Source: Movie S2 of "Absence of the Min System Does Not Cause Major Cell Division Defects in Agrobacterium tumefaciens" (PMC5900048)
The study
The authors delete minC, minD, minE or all three genes and examine cell shape, constriction sites, FtsZ position and chromosome segregation. In E. coli, Min proteins help control where FtsZ, the protein that forms the division ring, assembles. A. tumefaciens elongates from one pole, the new (growing) pole.

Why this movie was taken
It is one of several time-lapses following FtsZ in living ΔminE cells, for comparison with wild type. Cells carry a plasmid constitutively expressing FtsZ-GFP at a low level and sit on an ATGN agarose pad. Phase contrast shows cells dark on grey; FtsZ-GFP is overlaid in green. Single panel, 30 frames, one every 10 min. No clock or scale bar is visible in the frames supplied.

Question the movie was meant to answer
In a cell without MinE, where is FtsZ over time, and does the cell divide, and if so where?

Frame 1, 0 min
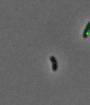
The system is a single *Agrobacterium tumefaciens* cell lacking MinE, about to grow and perhaps divide. This rod elongates from its new pole, then switches to building wall at a division site near midcell. FtsZ, a tubulin-like GTPase, polymerises there into a ring that recruits the wall-building and constriction machinery. In *E. coli*, MinD carries the FtsZ inhibitor MinC on the membrane, and MinE releases MinD by stimulating its ATPase, so the pair oscillates between poles and inhibition is lowest at midcell. There, losing MinE leaves MinCD active along the whole membrane, blocking rings and producing filaments. The movie tests whether *Agrobacterium* depends on MinE in the same way.

The central cell is now a short, gently bent rod with no clear constriction, probably early in its cycle. It shows no detectable FtsZ-GFP focus or band, so no ring is evident. FtsZ could be dispersed, or the weakly expressed reporter may fall below the display threshold; native FtsZ is invisible here. A neighbour, only partly in view, does show FtsZ-GFP, with a bright focus close to its visible end, so the reporter can be detected in this field. The central cell's growing pole cannot yet be identified; asymmetric elongation could reveal it.

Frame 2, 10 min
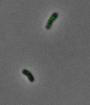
The two ΔminE cells are probably still in the elongation stage or between division cycles, with no clear division ring in either. Both are unconstricted, gently curved rods. The cell followed from the start is about as long as before, so 10 min is too short to reveal growth or identify its growing pole. It has turned and moved relative to its neighbour, probably because neither has settled firmly on the pad.

The neighbour, now wholly in view, has weak, patchy FtsZ-GFP along much of its body, without the earlier bright focus near one end. FtsZ may have dispersed from that focus, since its polymers turn over rapidly. However, cell movement between the phase and fluorescence exposures could misplace the signal, so I would not treat the first focus as a secure polar ring. The original cell shows at most faint, diffuse signal. This does not yet show that losing MinE blocks ring assembly.

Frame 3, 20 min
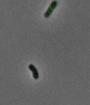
The ΔminE cells show no secure step toward division over this interval. The cell followed from the start still lacks a detectable FtsZ-GFP band. It keeps the same shallow bend near its middle as before, with a smooth outer edge, so this is the rod's natural curve rather than early constriction. It has turned, but it is about 5% longer along its curved axis with the bend unchanged, so it has probably begun to elongate, although one interval of this size is close to the uncertainty.

The neighbour keeps patchy FtsZ-GFP through its middle and toward one end, with little at the other, and has not gathered it into a ring. FtsZ there is probably still in unbundled polymers or subunits. The weak end might mean FtsZ is kept away from that pole, but both cells are still shifting, so a small offset between exposures could produce the same asymmetry. The difference in brightness between the two cells may reflect plasmid copy number or expression rather than division stage.

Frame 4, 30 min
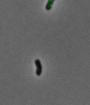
The followed ΔminE cell is elongating but has yet to build a ring that this reporter can show. Measured along its curved axis it is about 4% longer than at 20 min and about 9% longer than at 10 min, with the same bend, so turning on the pad does not explain the gain. Wall synthesis is therefore already under way without MinE, with no long adaptation to the pad after the first 10 min. The two arms either side of the bend were about equal at the start, and the gain since 10 min lies mostly in one of them. That hints at growth from a single pole, but the difference is still too small to name it. The cell has no FtsZ-GFP band and no paired notches, so it is bent rather than constricting.

The neighbour has moved partly out of view. Its visible pole is still poor in FtsZ-GFP, with signal starting a short way into the body. That repeat makes polar depletion of FtsZ somewhat more plausible, but the signal also lies toward one side of the cell, so an offset between exposures remains possible. With its middle no longer fully visible, its division state cannot be judged.

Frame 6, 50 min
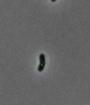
The followed ΔminE cell is elongating from one pole. It is about a tenth longer than at 30 min, and nearly all the gain lies in one arm of the bent rod, while the other arm and the angle of the bend stay the same. If the bend is fixed in old wall, as in a species that inserts new wall at one pole, the far end of the lengthening arm is the growing pole.

FtsZ may also be gathering briefly in the cell. A faint pale spot lies near the middle at 40 min, and at 50 min a clearer one lies near the bend, somewhat nearer the non-growing pole. At 50 min the cell carries a weak FtsZ-GFP tint that is strongest around the spot, so this one is probably a small FtsZ cluster. Its lack of strong colour says little, because the file stores colour so coarsely that even bright foci look nearly white at their centre. It does not span the cell, and a refractile granule remains possible, especially at 40 min, when there is no tint. The outer edge has no matching notch, so this is not constriction. The neighbour shows only a pole without detectable FtsZ-GFP.

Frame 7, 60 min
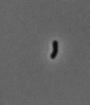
The followed ΔminE cell keeps elongating from one pole and has not kept a visible division site. It is about 4% longer than at 50 min, with the gain again in the arm that was lengthening, while the other arm stays the same length. The bend keeps its angle although the cell has shifted by about a cell length on the pad. A true constriction should deepen as new wall is built, so the indentation is a stable curve in old wall rather than a division site.

The pale spot near the bend is gone. If it was FtsZ, filaments gathered there and fell apart before maturing into a ring, which is plausible because FtsZ subunits exchange within seconds in other bacteria. However, the whole frame carries no fluorescence tint, so weak signal has probably dropped below what the file records, and its absence does not show that FtsZ has dispersed. The neighbour is out of view.

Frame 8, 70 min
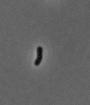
The followed ΔminE cell continues its steady elongation, about 4% longer than at 60 min and about a quarter longer than at 20 min, still without a secure division site. The bend keeps its angle, and the arm on the non-growing side has barely changed since the start, so the other pole is supplying most of the new wall.

A tiny pale spot has reappeared almost exactly at midcell. It lies at about the same distance from the non-growing pole as the faint spot at 40 min, whereas the clearer 50 min spot was nearer that pole. A body at a fixed place in the old half of the cell, such as a storage granule drifting in and out of focus, would fit. So would FtsZ filaments that gather, disperse and gather again, and the missing tint cannot decide, because weak signal loses its colour in this file. The spot does not span the cell and the outer edge stays smooth, so there is no constriction. Whether losing MinE delays or misplaces the ring remains open.

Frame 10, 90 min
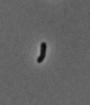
The followed ΔminE cell keeps elongating from one pole and has not committed to a visible division site. It is about a tenth longer than at 70 min and some 40% longer than at the start. The two arms of the bent rod began about equal. One is now more than half as long again as the other, which has hardly changed, and the bend keeps its angle throughout. The bend is therefore a fixed landmark in old wall that only appears to move off centre, and the far end of the longer arm is the growing pole. Unipolar growth is thus intact without MinE.

An off-centre constriction is ruled out as the cause of the bend, since it neither deepens nor gains a matching outer notch. The pale spot remains faint near the bend at 80 and 90 min, at about its earlier distance from the non-growing pole, so it has stayed in old wall while the cell lengthened away from it. It does not span the cell and does not establish a ring, and a dim reporter could still be hiding one.

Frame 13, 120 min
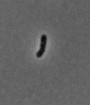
The followed ΔminE cell continues the steady elongation seen since about 20 min and is roughly a tenth longer than at 90 min. At this pace it would double its starting length in about three hours. Wall synthesis therefore continues without MinE. The gain lies in the longer arm, while the shorter arm and the bend are unchanged. That confirms the far end of the longer arm as the growing pole and the other end as the inert old pole.

The cell still has no secure ring or constriction. Its interior becomes mottled, with a pale patch in the longer arm, away from the bend, at 110 and 120 min, plus fainter ones nearby. This patch lies much farther from the old pole than the earlier midcell spots, so it is a different structure. Storage granules or uneven cytoplasmic density would produce such mottling, and so would a dim, still scattered FtsZ-GFP assembly, since weak signal can lose its tint in this file. The outer edge at the bend still lacks a matching notch.

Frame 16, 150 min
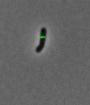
The followed ΔminE cell has assembled an FtsZ ring, so losing MinE does not block ring assembly here as it does in *E. coli*, where MinCD without MinE inhibits rings throughout the cell (PMC4429545). By 140 min an uneven FtsZ-GFP band crosses the rod, and by 150 min it is brighter and more continuous at the same place, as expected if filaments are accumulating and condensing into a ring. The fainter tint around it is probably colour blur from video compression.

The ring sits off centre, a little under two-fifths of the way along the cell from the growing pole, at the end of the longer arm. Measured from the old pole, it lies about one starting cell length away. The part beyond it is therefore mostly wall added during the movie, so the cell is set to divide near its growing pole and shed mainly its new growth. The paper's wild-type movie shows a ring nearer the middle, so MinE loss may have displaced this one, though one cell cannot prove that. The cell is close to a tenth longer than at 120 min and not yet clearly narrowed at the ring.

The bend lies elsewhere, so it was not the division site. The pale patch at 120 min lay near this position and could have been early FtsZ.

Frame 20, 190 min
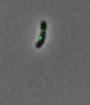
The ΔminE cell has begun to constrict at its off-centre ring, while FtsZ leaves that site. The FtsZ-GFP band condenses into a bright, compact focus by 160 min, dims at 170 min and is nearly gone by 180 min. By 190 min both edges are indented there, though separation is not established. Ring disassembly during constriction would fit, but premature FtsZ loss could still stall division; in the paper's wild-type movie the signal stays at the site until the siblings fold apart.

FtsZ-GFP is instead more evident in the larger, bend-side compartment, as a focus on the bend's outer side at 180 min and on its inner side, closer to the first ring, at 190 min. These may be unstable assemblies built from released subunits; neither spans the cell as a ring.

The segment between the constriction and the growing pole now stays constant, so that pole has stopped extending. The cell still lengthens, almost entirely between the constriction and the bend. This is what a switch of wall synthesis from the growing pole to the division site predicts; in this species polar growth is known to stop when the divisome takes over (PMC5686542). The switch therefore works without MinE, but the new wall goes mainly to the larger compartment, leaving the ring less central.

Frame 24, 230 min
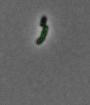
The ΔminE cell has almost certainly divided, at the off-centre site where its FtsZ ring formed. The notch persists through 220 min. By 230 min the two halves have swung out of line, each with its own rounded end, as expected once the wall joining them is cut or nearly so; a last thin link cannot be excluded. Constriction thus continued after most FtsZ-GFP had left, so my worry that early FtsZ loss might stall division is not borne out. The daughters are unequal, the smaller holding roughly a third of the combined length, so MinE loss permits division but here coincides with a misplaced site.

The bright FtsZ-GFP focus of 190 min is gone by 200 min, so it was transient. The larger daughter now has patchy signal through its body, reaching toward its new pole but weak at its old one. The smaller has almost none, probably because the FtsZ pool was partitioned unequally, though selective degradation is possible.

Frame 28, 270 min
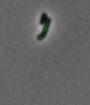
The ΔminE daughters are now separate: the larger one's new pole advances steadily past its sibling's until the two lie partly side by side, so the thin link I left open at 230 min is now very unlikely. The larger daughter looks roughly a fifth longer, though overlap may have hidden part of its new pole at first, while the smaller changes little. Growth at the larger daughter's new pole would explain both the lengthening and the sliding, as expected for this polar-growing species, but pivoting of the cells probably contributes.

FtsZ-GFP in the larger daughter is becoming less evenly spread. By 260 min it is strongest from the new-pole side to the middle, and by 270 min it is brightest near midcell and weak at both poles. FtsZ may be gathering for another division, but this broad, uneven zone is not yet a ring. The smaller daughter still shows little FtsZ-GFP; the faint tint where they overlap could be its sibling's.

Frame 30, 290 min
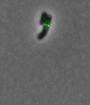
The larger ΔminE daughter is gathering FtsZ for a second division. Its broad midcell zone brightens by 280 min into patches strongest at the outer edge, and by 290 min a narrow FtsZ-GFP band with a bright outer spot crosses the rod. The old-pole part, faintly tinted at 270 min, is now almost free of signal, so FtsZ has probably joined the assembly from the surrounding pool. This looks like an early ring, though one frame cannot show that it is stable.

The band lies about two-fifths of the way from the new pole, nearer that pole than the brightest patch at 280 min. Continued growth there could bring it closer to midcell. Neither daughter lengthens measurably, and the band site has not narrowed. The smaller daughter shows no ring of its own.

As the recording ends, this cell shows that *Agrobacterium* can assemble FtsZ and divide without MinE, once at an unequal site. The second division's outcome is unseen, and one lineage cannot show how often placement fails.

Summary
*Agrobacterium* elongates from its new pole, then FtsZ polymerises into a ring that directs wall synthesis and constriction. In *E. coli*, MinE keeps the inhibitor MinCD moving, so that rings form at midcell. The followed ΔminE cell elongated steadily from about 20 min, and almost all the gain lay in one arm of the bent rod while the other arm and the bend stayed constant, so growth was from one pole. It showed no definite FtsZ-GFP ring for over two hours. A band crossed it off centre by 140 min, nearer the growing pole and about one starting cell length from the old pole. The band strengthened at 150 min, condensed at 160 min and was nearly gone by 180 min. The growing pole then stopped extending, and further lengthening lay mainly between the constriction and the bend. By 190 min the cell was close to twice its starting length and indented there. Its halves had swung out of line by 230 min, and the daughters slid past each other by 270 min. The larger lengthened by about a fifth from 230 to 270 min, probably at its new pole, and gathered FtsZ-GFP into a narrow band by 290 min. The smaller changed little and showed no ring. The pale spots before 140 min remain unexplained, though the one at 50 min carried a weak FtsZ-GFP tint.

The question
The movie answers this for one lineage. FtsZ-GFP is undetectable or unresolved at first, forms an off-centre ring (140–160 min), leaves before separation, and later gathers in the larger daughter (270–290 min). The cell divides at that ring's site (190–230 min), near its growing pole, and the smaller daughter, about a third of the combined length, is mostly newly made wall. MinE is therefore not essential for unipolar growth, ring assembly or division here, but it may matter for placement. In the paper's wild-type movie the ring sits about 0.42–0.46 of the way along the cell, against 0.35–0.38 here. Wild-type daughters are also unequal, the growth-pole one being about 12% shorter (PMC5553026), far less than the roughly twofold difference here. One cell of each kind cannot prove that MinE loss caused the shift, and FtsZ-GFP adds to native FtsZ. The second division is unseen.

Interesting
1. The larger daughter's old-pole region has little FtsZ-GFP at 190 and 290 min, as did the neighbour's visible pole at 30 min. Something may exclude FtsZ there, perhaps the chromosome, a polar protein or MinCD held without MinE. Coarsely stored colour sharpens the edges of the signal, so the pattern is only moderately secure and the cause a guess. Imaging FtsZ with DNA and MinD labels, and in the triple mutant, would test it.

2. The smaller daughter has little FtsZ-GFP and barely grows. In wild type, the daughter inheriting the growth pole is delayed in chromosome segregation (PMC5553026), so a slower cycle here may be normal. It may also have inherited too little FtsZ, degraded it, or lacked a complete chromosome. Following more sibling pairs with labelled chromosomes and native-level tagged FtsZ would separate these.

3. FtsZ-GFP leaves the ring well before separation, whereas in the wild-type movie it stays until the siblings fold apart. A focus then appears in the larger compartment at 190 min, but it lies nearer the old pole than the band of 290 min and was gone by 200 min, so it probably did not mark the next site. Faster imaging, with a wall-synthesis label, would show whether such foci compete with the ring for FtsZ.

